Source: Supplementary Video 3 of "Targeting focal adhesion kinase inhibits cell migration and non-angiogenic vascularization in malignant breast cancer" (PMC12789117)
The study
The authors use defactinib, an oral selective FAK inhibitor, and FAK siRNA to test what FAK does in cell shape, migration and non-angiogenic vascularization in two human breast cancer lines, JIMT-1 (HER2-positive, trastuzumab-resistant) and MDA-MB-231 (triple-negative), in culture and in mouse tumours.

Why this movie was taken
It is the vehicle (DMSO, no defactinib) control for MDA-MB-231 in a tube formation assay, which tests whether cells can arrange into vessel-like structures; a companion movie shows 10 µM defactinib. Cells were seeded on Matrigel in 24-well plates in complete EBM-2 medium at 37 °C and 5% CO2. Single panel, phase contrast, with no fluorescent marker; bright objects are cells. Imaging ran for up to 24 h after seeding; the stated interval is unclear ("2 min and 30-s"), the real time per movie frame is not given, and there is no printed clock or scale bar.

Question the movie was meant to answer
How do control MDA-MB-231 cells move, change shape and arrange themselves on Matrigel over time, if at all?

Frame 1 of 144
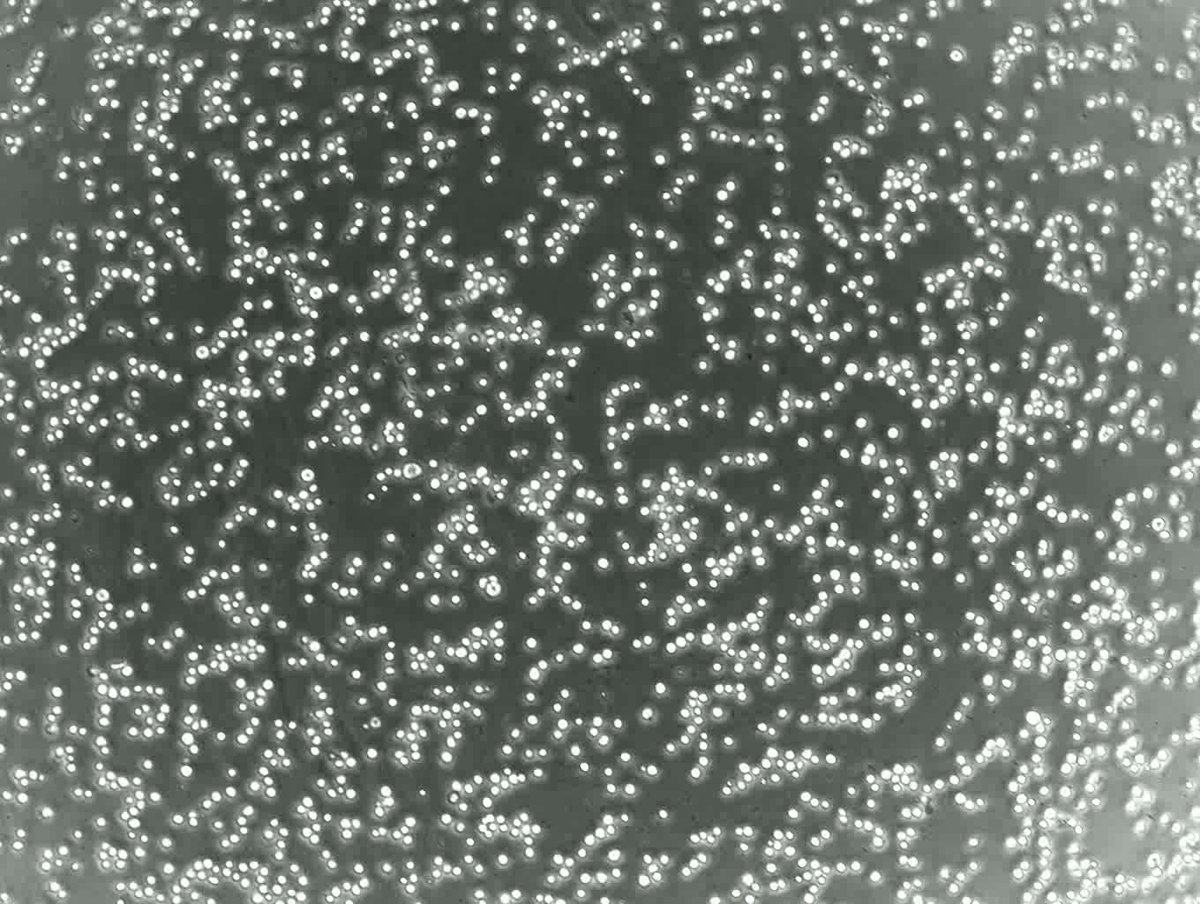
These are MDA-MB-231 cells, mesenchymal-like triple-negative breast cancer cells, newly settled on Matrigel, a soft basement-membrane gel rich in laminin and collagen IV. In other work, such cells grip this matrix through integrins, which cluster and activate FAK and its partner Src. That signalling drives adhesion turnover and Rac- and Rho-dependent actin remodelling, so cells can extend protrusions, crawl and pull on the gel. On a compliant matrix, traction and cell–cell contact can gather cells into cords that resemble vessels without endothelium, a behaviour called vasculogenic mimicry. With FAK uninhibited here, the movie sets the baseline for what these cells do before defactinib is compared.

At this moment the cells have barely engaged the matrix. Nearly all are round and strongly refractile, as expected of thick, unspread cells with cortical tension still dominating, and almost none shows a clear protrusion at this magnification. They lie singly, in short bead-like rows and in small loose clusters, with bare gel between. The rows probably reflect uneven settling and early contact rather than active patterning, since the cells within them remain separate spheres. A true network would require them to elongate, join and clear the spaces between. Roundness alone does not tell us whether every cell is viable.

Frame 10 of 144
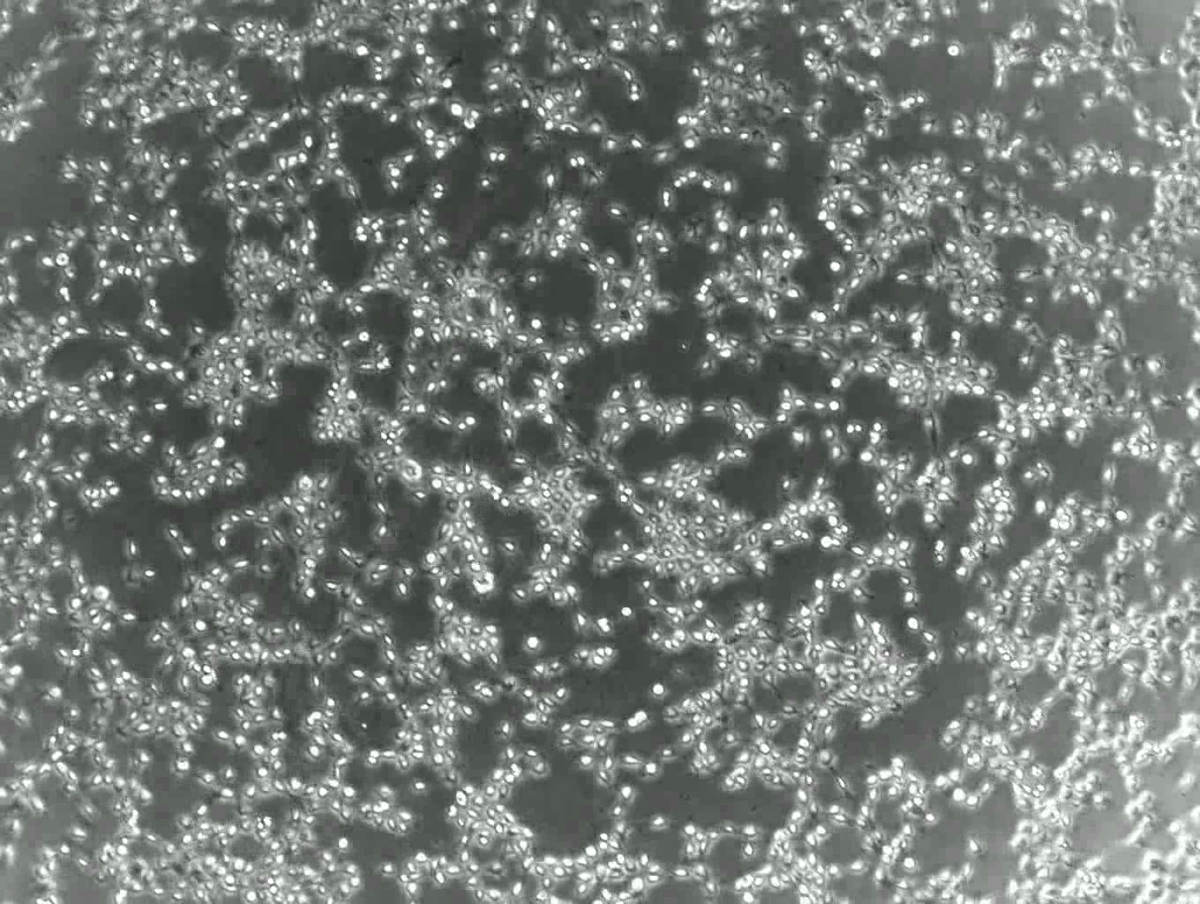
The MDA-MB-231 cells have now engaged the matrix, changing from separate spheres into a spreading, connected population. By frames 3–5, many had lost their uniform brightness, as expected when cells flatten and thin, and neighbours had closed ranks into patches. By frames 7–10, many were oval or spindle-shaped, and short chains linked patches around cell-free gaps. Underneath, integrin binding to laminin probably activates FAK and Src, letting Rac-driven actin protrusion overcome cortical rounding, though no molecule is visible here.

Patches grew largely where cells had already lain close together, so the initial rows and clusters seem to have seeded this pattern more than I suggested. Spreading and short-range crawling or pulling could both draw neighbours together. Thin dark strands now span some gaps between patches; these could be stretched cell processes or gel strained by traction, which in other work guides cells between clusters. Some cells remain round, and the links are still broad and irregular, so this is an early meshwork, without evidence of lumens.

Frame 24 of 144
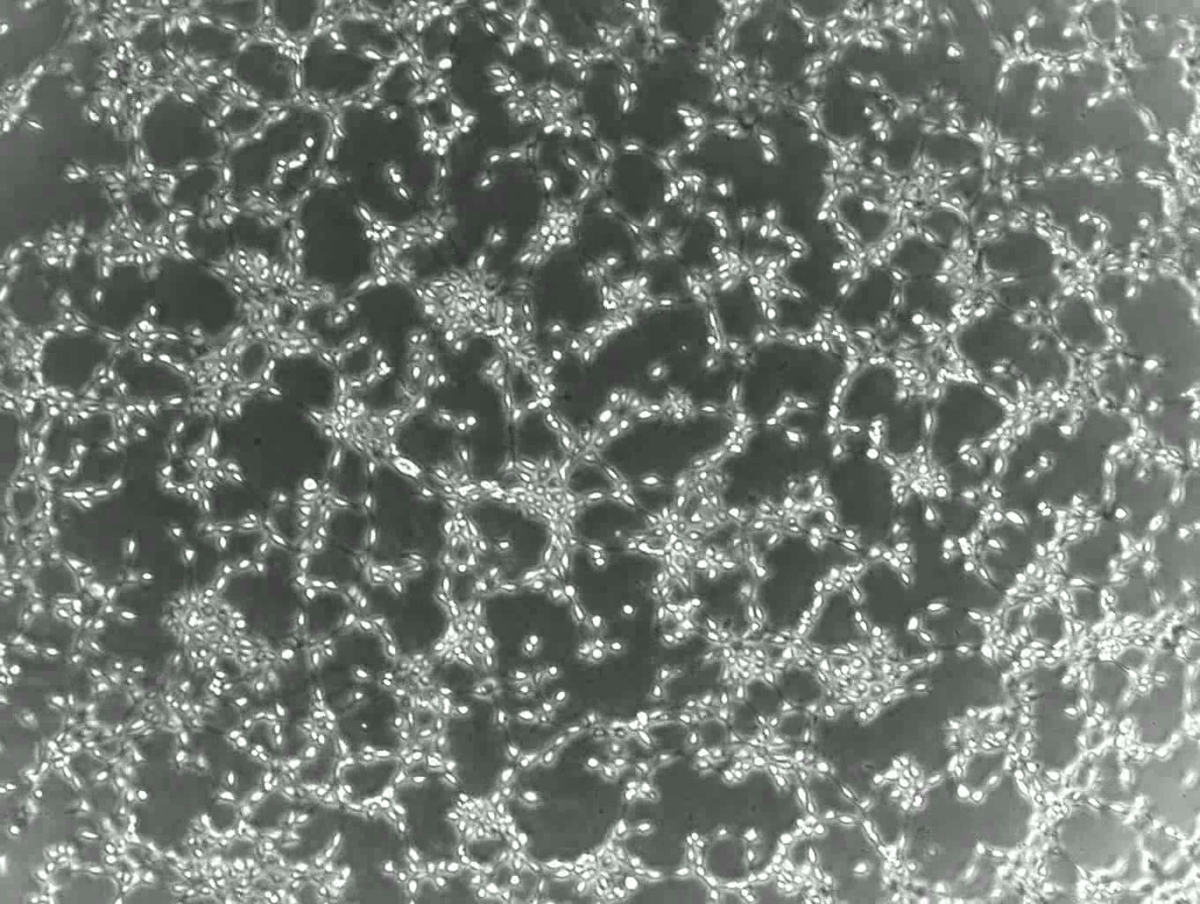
The MDA-MB-231 cells are now remodelling their loose meshwork into a network of nodes joined by narrow cords. Broad patches tighten into compact hubs as cells at their edges become spindle-shaped and line up end to end along the links, many of them now only one or two cells wide. The rearrangement is gradual: scattered cells below the central gap first form a ragged row, then a continuous cord by frames 22–24, while neighbouring gaps become cleaner and rounder.

Polarised crawling combined with actomyosin pulling on the gel and on neighbours would explain both compaction and alignment, with FAK-dependent adhesion turnover probably letting cells release and re-grip. Dark strands persist between hubs, some with elongated cells along them, which fits guidance by strained matrix, though chemical attraction could contribute. Cells isolated in gaps, most now oval and only a few still round, typically shift by less than a cell diameter, so joining seems to favour cells already in contact or polarised. They are not inert: in the gap below centre, two large round cells each split into a touching pair between frames 10 and 14, which looks like division. The cords resemble vessels in plan only; whether they are hollow cannot be judged here.

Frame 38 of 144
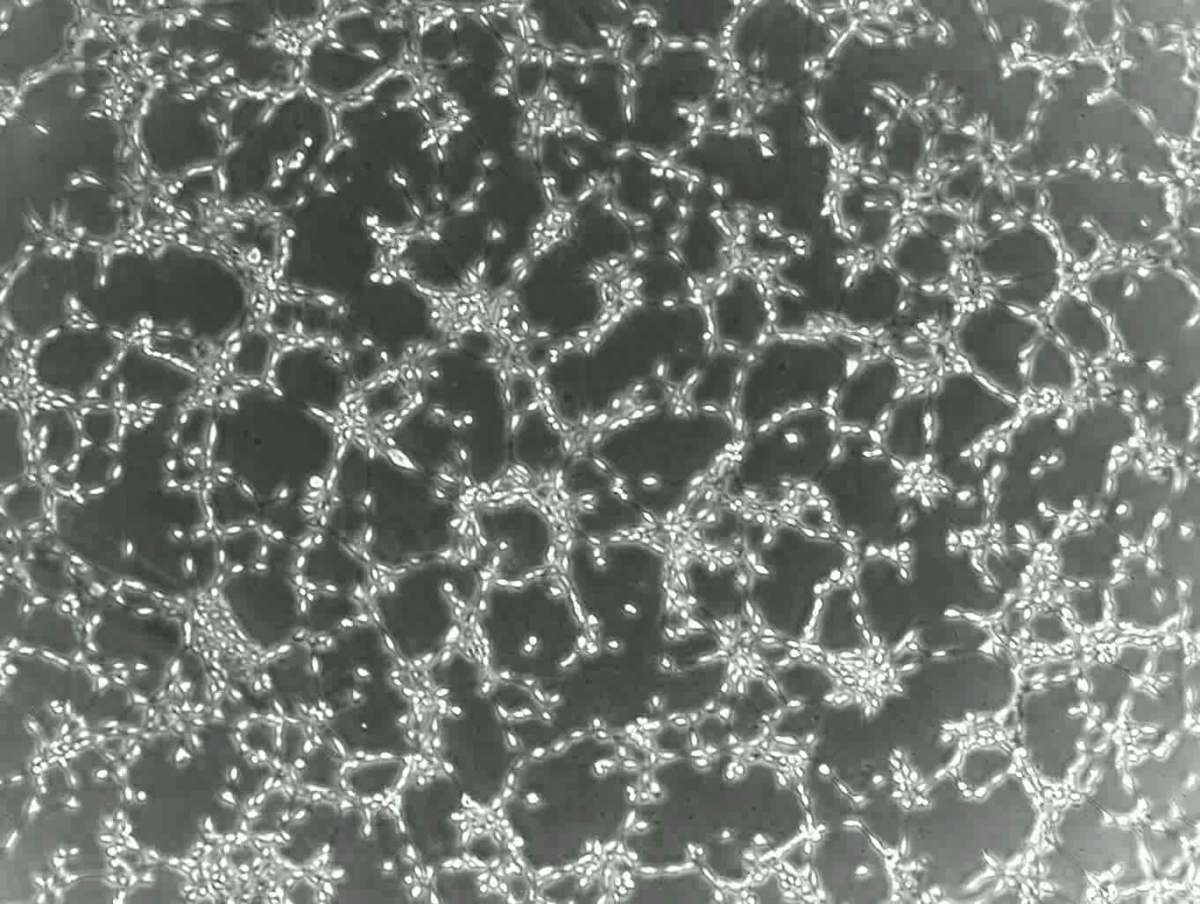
The MDA-MB-231 network is now coarsening: cells pull into fewer, tighter hubs and straighter cords, and neighbouring gaps merge as the weak cell bridges between them thin out or withdraw. Near the left edge, for example, two adjoining gaps become one broad opening bordered by a continuous cell arc. Hubs turn star-shaped, with spindle cells pointing outward from dense centres, as if polarised along lines of tension.

Links are both made and lost. Right of centre, a loose row of cells extends and by frames 36–38 joins a neighbouring chain, closing a new loop. Meanwhile, the cord between two central hubs parts, leaving a bright elongated cell at one free end and only a faint strand across the break. Contraction probably outpaced adhesion there, although cells may simply have crawled apart. Faint streaks in the gel beside a compacting lower-left hub fit traction straining the matrix. Isolated cells, most of them oval or spindle-shaped and only a minority still round, mostly stay put, so existing connected cells are rearranging more than stragglers are being recruited.

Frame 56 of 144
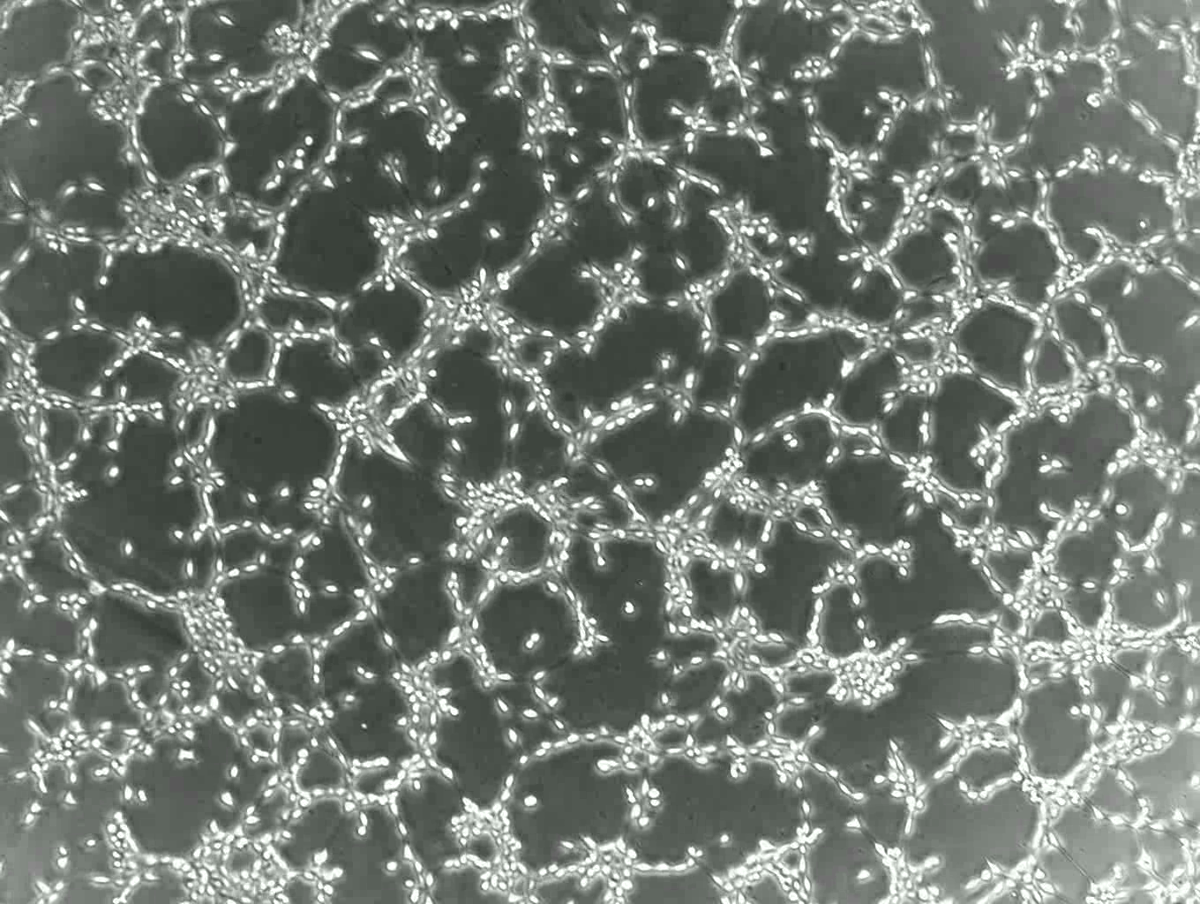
The MDA-MB-231 network is now consolidating more than expanding: most hubs and gaps keep their places while cells turn loose rows into continuous cords. Right of centre, a beaded row straightens and joins a previously more isolated star-shaped cluster, then links onward to the right. From the central upper hub, cells strengthen the broad cord toward the hub below and to its left, while a small opening in that hub narrows. The patch above the central upper hub condenses while keeping its slim cord to it. In the central lower hub, cells around a loop that is already closed draw inward, shrinking its opening by about a third into a small ring.

Crawling along existing links, with mutual pulling, would explain both alignment and compaction. One lower-right hub loses some of its spikes and rounds up, probably as cell–cell cohesion and contractility gain over outward spreading. The dark wedge beside the lower-left hub sharpens as its cord straightens, supporting sustained gel strain. The parted central cord does not visibly rejoin, and some cells, mostly elongated, remain isolated, so bridging is still selective.

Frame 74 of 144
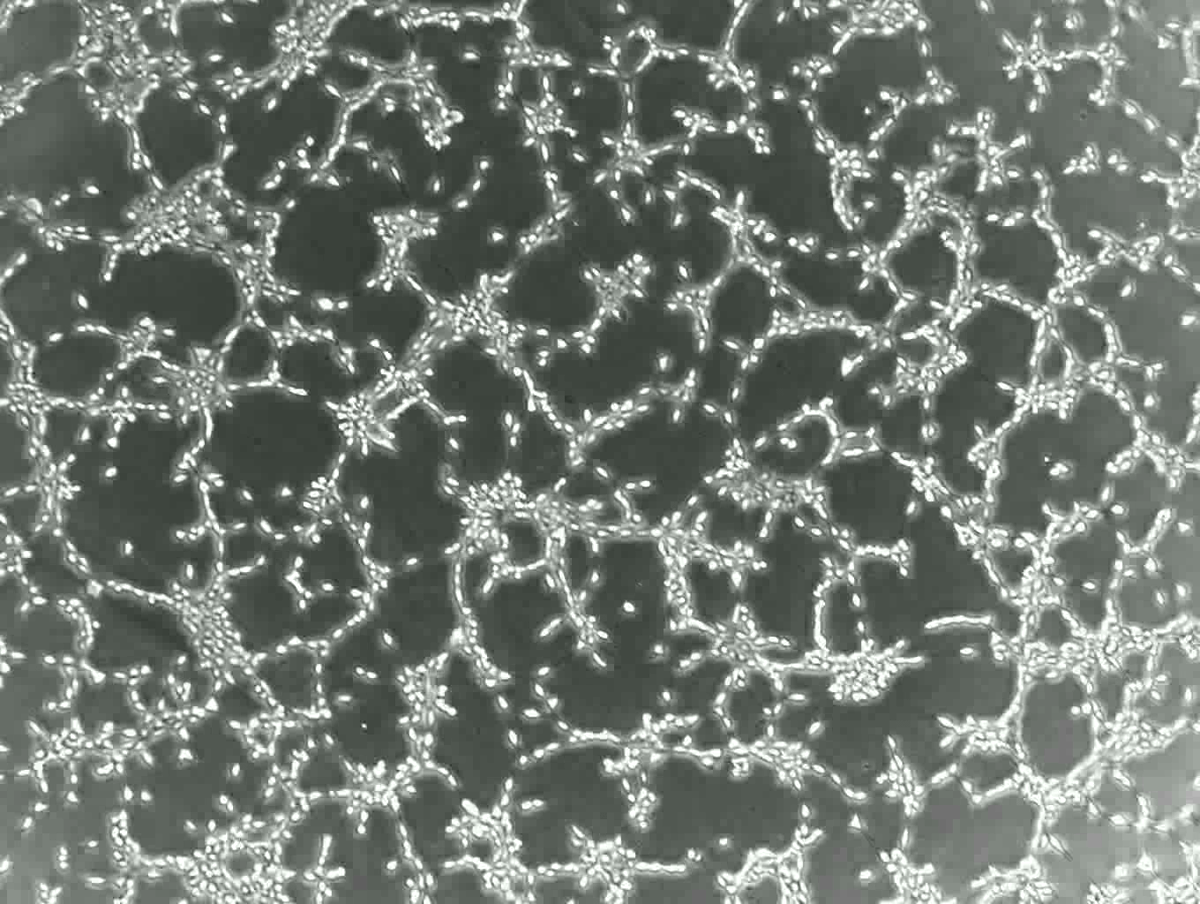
The MDA-MB-231 cells are pulling their established network tighter, and weak links now fail alongside strong ones that condense. On the left, a loose, wide row draws into a slim, nearly straight cord, and the cord descending from the central upper hub packs into a rope. The ring in the central lower hub narrows to roughly half its opening, while the upper-left hub becomes denser.

Elsewhere, the chain rising from a small hub left of the upper centre breaks, stranding a few cells as that hub tightens. A bright cord beside the right-hand network keeps only a narrow attachment there, while its free tip inches toward the lower-right hub. Uneven contractile load would explain such thinning: well-populated cords bear tension, whereas sparse ones slip or detach, though cells crawling into hubs would thin links too.

Stragglers can also be recruited. In the gap below the central lower hub, an isolated pair of cells elongates from about frame 62, points at the nearest spur and reaches it by frame 74. Remodelling also makes small openings: right of centre, neighbouring cells part into two strands around a slit, early in the interval, and this persists. The lower-right hub keeps its compact core but gains a straighter upper border aligned with its cord, so rounding was not its only trend.

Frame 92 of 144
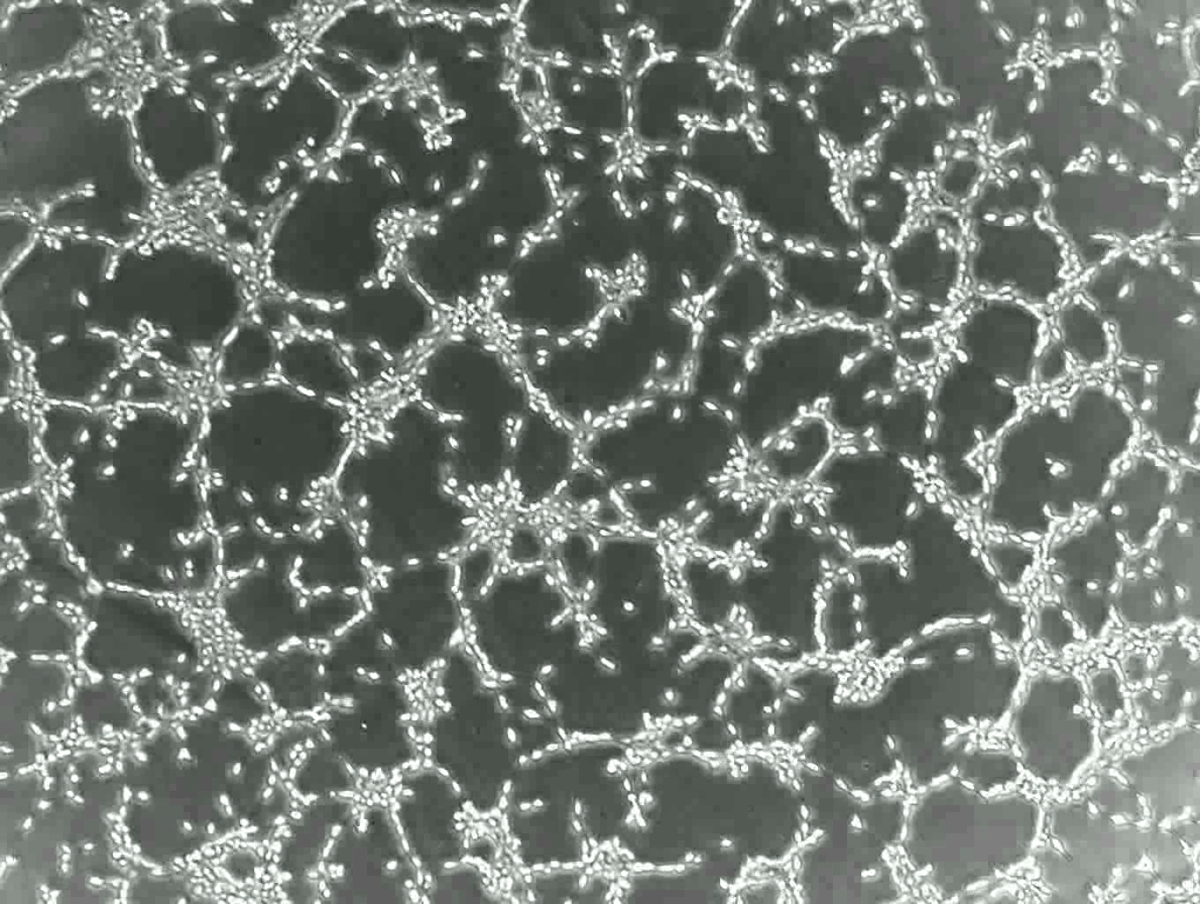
The MDA-MB-231 cells are still knitting their network together, so this interval is more than tightening and breakage. The cluster above the centre sends a file of cells downward that meets the free end of a neighbouring cord by about frame 83 and then thins. Just to its right and below, an arch grows one limb back to its hub, closing a loop. On the upper left, scattered cells line up into a long curved cord, while the hub left of centre thickens its sparse link to the cluster below it.

The bright cord beside the right-hand network now bridges toward the lower-right hub: its free tip and a cell extending from the hub close the space between them by about frames 87–92. Polarised cells probably crawl along strained gel toward nearby neighbours, then pull the new link taut.

Small openings tighten: the central hub packs into a star as its ring shrinks to about half, though it stays open; the slit right of centre narrows; and the small ring near the top persists. Contraction can therefore squeeze fine loops without quickly erasing them, and these openings give no evidence of lumens. In a gap on the lower left, two isolated cells each become touching pairs in place between frames 88 and 92, which looks like division, so at least some stragglers are alive.

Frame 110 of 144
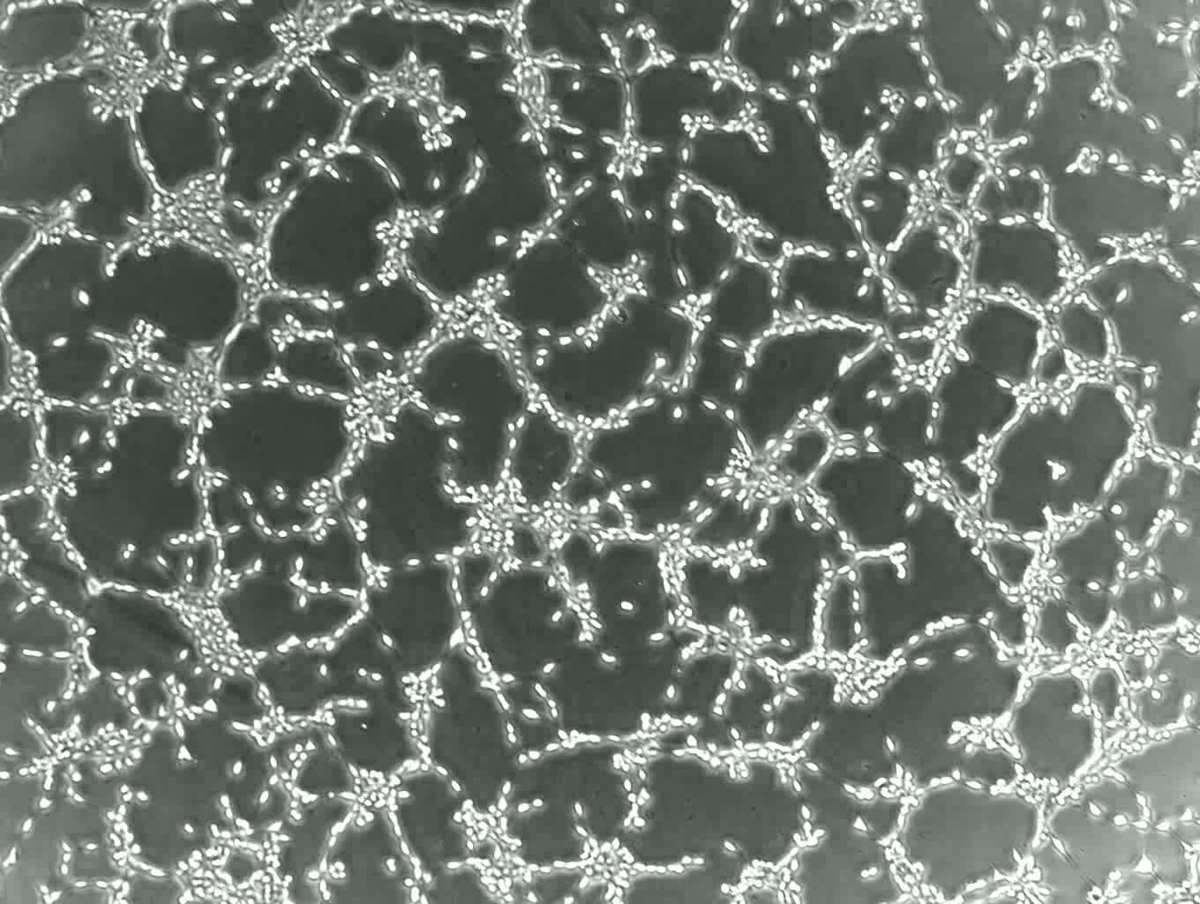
The MDA-MB-231 network now keeps most of its hubs and large gaps, and its cells are adding short cross-links between structures already close together. A spur on the central lower hub lengthens upward until its cells meet the V-shaped cord above, closing a loop. Below and to the left, a cord's loose tail fills into a file that nearly reaches the end of the long lower cord. The hub right of centre also gains a row of cells toward its lower-left neighbour, while the opening on its upper side narrows.

Hubs therefore act as sources of cells for new links as well as sites of compaction, probably through polarised crawling along strained gel. Near the star-shaped node above centre, elongated cells line up with a thin dark strand by frame 110, which supports that guidance, though the strand may be a cell process. The cord below this node thins, and so does the bright cord bridging toward the lower-right hub, suggesting that cells or tension are being redistributed and that links remain reversible.

